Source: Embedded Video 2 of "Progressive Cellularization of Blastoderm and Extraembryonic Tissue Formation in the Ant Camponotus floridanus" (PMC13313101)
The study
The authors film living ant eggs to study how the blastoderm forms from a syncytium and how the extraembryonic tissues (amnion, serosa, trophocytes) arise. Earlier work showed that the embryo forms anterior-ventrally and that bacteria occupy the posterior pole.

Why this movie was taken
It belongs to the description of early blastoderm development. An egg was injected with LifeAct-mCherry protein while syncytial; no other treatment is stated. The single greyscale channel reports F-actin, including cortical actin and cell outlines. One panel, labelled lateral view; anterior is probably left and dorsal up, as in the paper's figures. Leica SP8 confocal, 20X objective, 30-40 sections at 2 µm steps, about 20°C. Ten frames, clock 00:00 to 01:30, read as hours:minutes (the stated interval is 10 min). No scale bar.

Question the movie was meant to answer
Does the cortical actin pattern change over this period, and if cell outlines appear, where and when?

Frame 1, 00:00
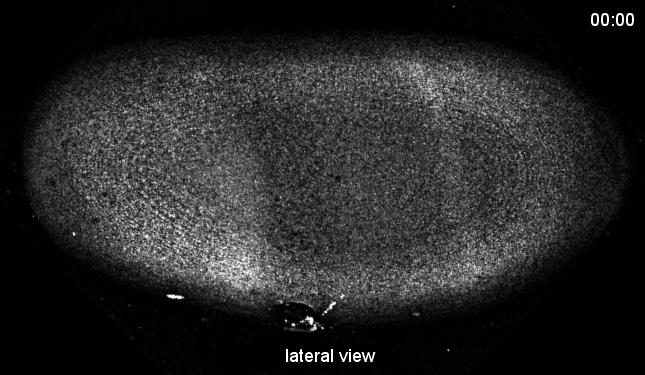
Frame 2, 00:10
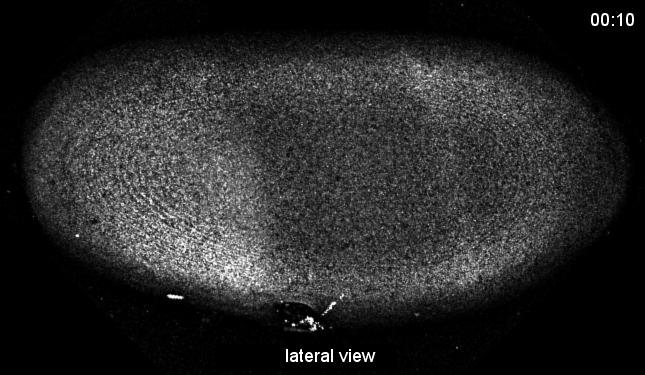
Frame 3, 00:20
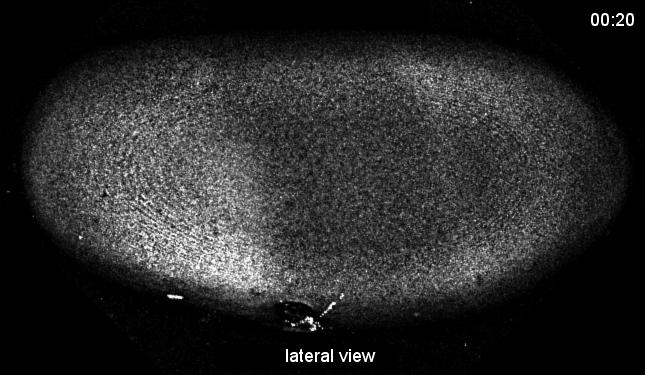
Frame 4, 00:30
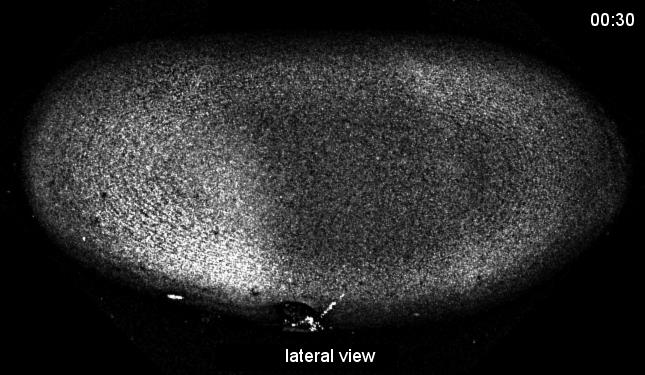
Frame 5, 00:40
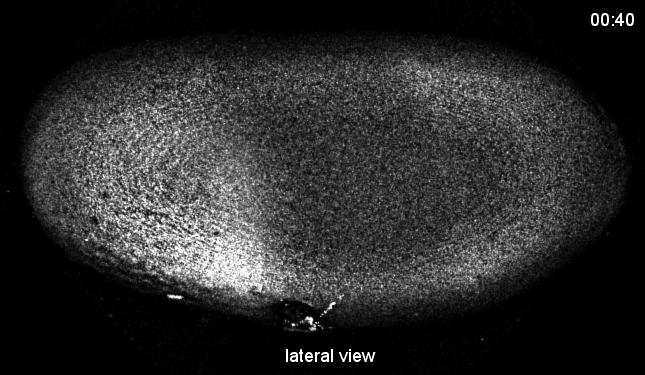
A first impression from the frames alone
A bright, unpatterned LifeAct zone precedes the actin pattern and moves outward ahead of it. Seen: the anterior surface brightens for about 30 min with only fine grain, and units appear within it at 00:40-00:50. At 01:10-01:20 the same grainy brightening occurs over the anterior-dorsal flank and beside the middle, outside the existing units. Inference: cytoplasm, nuclei or a diffuse cortical actin pool may arrive before each patch of cortex is organised, giving a two-step process of enrichment then patterning. The background describes no such zone. Unbound probe carried by cytoplasm, or a change in surface height relative to the sections, are real alternatives.

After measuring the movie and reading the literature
Actin brightening precedes units in ant eggs
In one living ant egg filmed from the side, the actin label at the surface brightened without any visible pattern before cell-like units appeared in most places measured, and in that egg and one of two others a brief second brightening reached the rear half later than the front; what causes it is untested.

What could not be tested comes first. These films carry one actin probe, with no nuclear marker, inert tracer or z-stack. They cannot show that the bright zone is extra F-actin, or that it follows nuclear division. The source paper's most relevant picture, Supporting Fig. S1, would not open.

What is seen: in the lateral egg the anterior-ventral surface brightens 40% in 30 min with no unit-scale texture, and units appear from 00:40. Across 25 measured tiles of this egg, brightness peaks before texture onset in 17, coincides in 6, and 2 never become textured; the method favours this order. The ventral egg looks alike by eye, but its order was not measured.

The first reader's second brightening, at 01:10-01:20, is real but different from the description. It includes cortex that already has units, and it is a pulse that falls by 25-40% within about 30 min. In the lateral egg it is early over the anterior-dorsal flank and near x=240-270, late in the anterior-ventral row, and reaches x=450 at about 120 min, in order in 3 of 3 rows. In the ventral egg it is nearly simultaneous to x=390 and later beyond that, in order in 2 of 3 rows. The dorsal egg shows no front in any of 3 rows. So the delayed posterior pulse is found in 2 of 3 eggs. Display scaling, drift and file splicing are excluded.

Around the pulse, caps become a polygonal network, which breaks down and is followed by smaller caps, in both eggs examined. In Drosophila a change from caps to furrows marks each syncytial division (established knowledge), so I favour a link to the nuclear cycle at about 50%. Counts support this only in part: 99→162 caps in the ventral egg, 106→116 in the lateral egg. Flowing or thickening cytoplasm remains a serious rival. A change in surface height also stays open, since the silhouette does not measure the surface facing the lens, and the anterior end of the lateral egg changes shape just after the pulse.

The paper already reports cortical actin 'high in the anterior' before cellularization and a posterior advance of cellularization, and Fig. 2a shows the grainy zone. What remains is the timing, the pulse and the loss of the first network, which the text does not mention. Waves in syncytial divisions and in cortical actin are known elsewhere (abstracts only). A nuclear marker with an inert tracer, every 1-2 min, would decide.

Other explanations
1. Probe-rich cytoplasm thickening or flowing under the surface (unbound LifeAct); about 25%. For: grainy and unstructured; crude protein; no inert marker. Against, weakly: a fall of 25-40% in 10-30 min suits a reversible state, but reversible flow would do the same.
2. Surface height, shape or section geometry; about 15%. For: z-contour rings; dim centre where the surface is nearest the objective; the anterior tip shifts 9 px; the lateral silhouette at x=100 grows 207→236 px, with 216→233 between 100 and 120 min, just after the pulse. Against: silhouette changes by about 5 px or less at x=200-450 in the lateral egg. The silhouette cannot show the height of the surface facing the objective, so this is not excluded. In the ventral egg x=350 changes 234→252, probably the bubble at the edge leaving.
3. Injection-site or wound effect; about 7%. For: bright ventral spot beside debris at the zone edge in two eggs. Against: the zone fills the anterior, and the second pulse is earliest on the anterior-dorsal flank.
4. Display scaling, drift or splice; under 3%. Against: steady middle and posterior controls, debris registration, and File 3 agreeing with Files 4 and 5 within 0.1% in mean.

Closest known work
PMC13313101 (source, opened): nearest. Same: anterior-high cortical actin before cellularization; posterior progression of cellularization. Left as new: the timing of brightening against unit appearance (1 egg measured), the transient pulse (2 of 3 eggs), and breakdown of the first network (2 eggs, by eye).
PMC12839969 (opened, passages only): Drosophila syncytial caps with actin protrusions in interphase, depleted in metaphase as furrows extend. Same kind of cap-to-furrow change; differs in species and time scale; the passages read do not concern egg-wide brightness.
Abstracts only, not opened: PMC3616919 (Drosophila divisions proceed in waves from the poles); PMC9259616 (cricket nuclear cycle length varies with density); PMC9206115 and PMC12324453 (travelling F-actin waves in other embryos and model cortices); PMC12505272 (honeybee live imaging from blastoderm). These are leads, not tests.

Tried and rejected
Rejected: global gain or bleaching, drift, and a contrast jump between Files 4 and 5. Not rejected: height of the surface facing the objective, cytoplasm thickness.
Results against the reading: dorsal egg 0 of 3 rows; one ventral row rho 0.21; ventral front near-simultaneous up to x=390; lateral anterior-ventral row late (99-101 min); no added delay beyond x=450 in the lateral egg; 6 of 25 tiles without lag and 2 without onset; no clean cap doubling; unstable lattice spacing; mid-flank brightening within existing units; silhouette growth at x=100 just after the pulse.
Dropped since the first version: an anterior-ventral origin of the pulse; the ventral front speed; the claim that enrichment-then-patterning was measured in the ventral egg; 'locked to the nuclear cycle'.
All 40 calls were spent, so no further test or figure could be added.

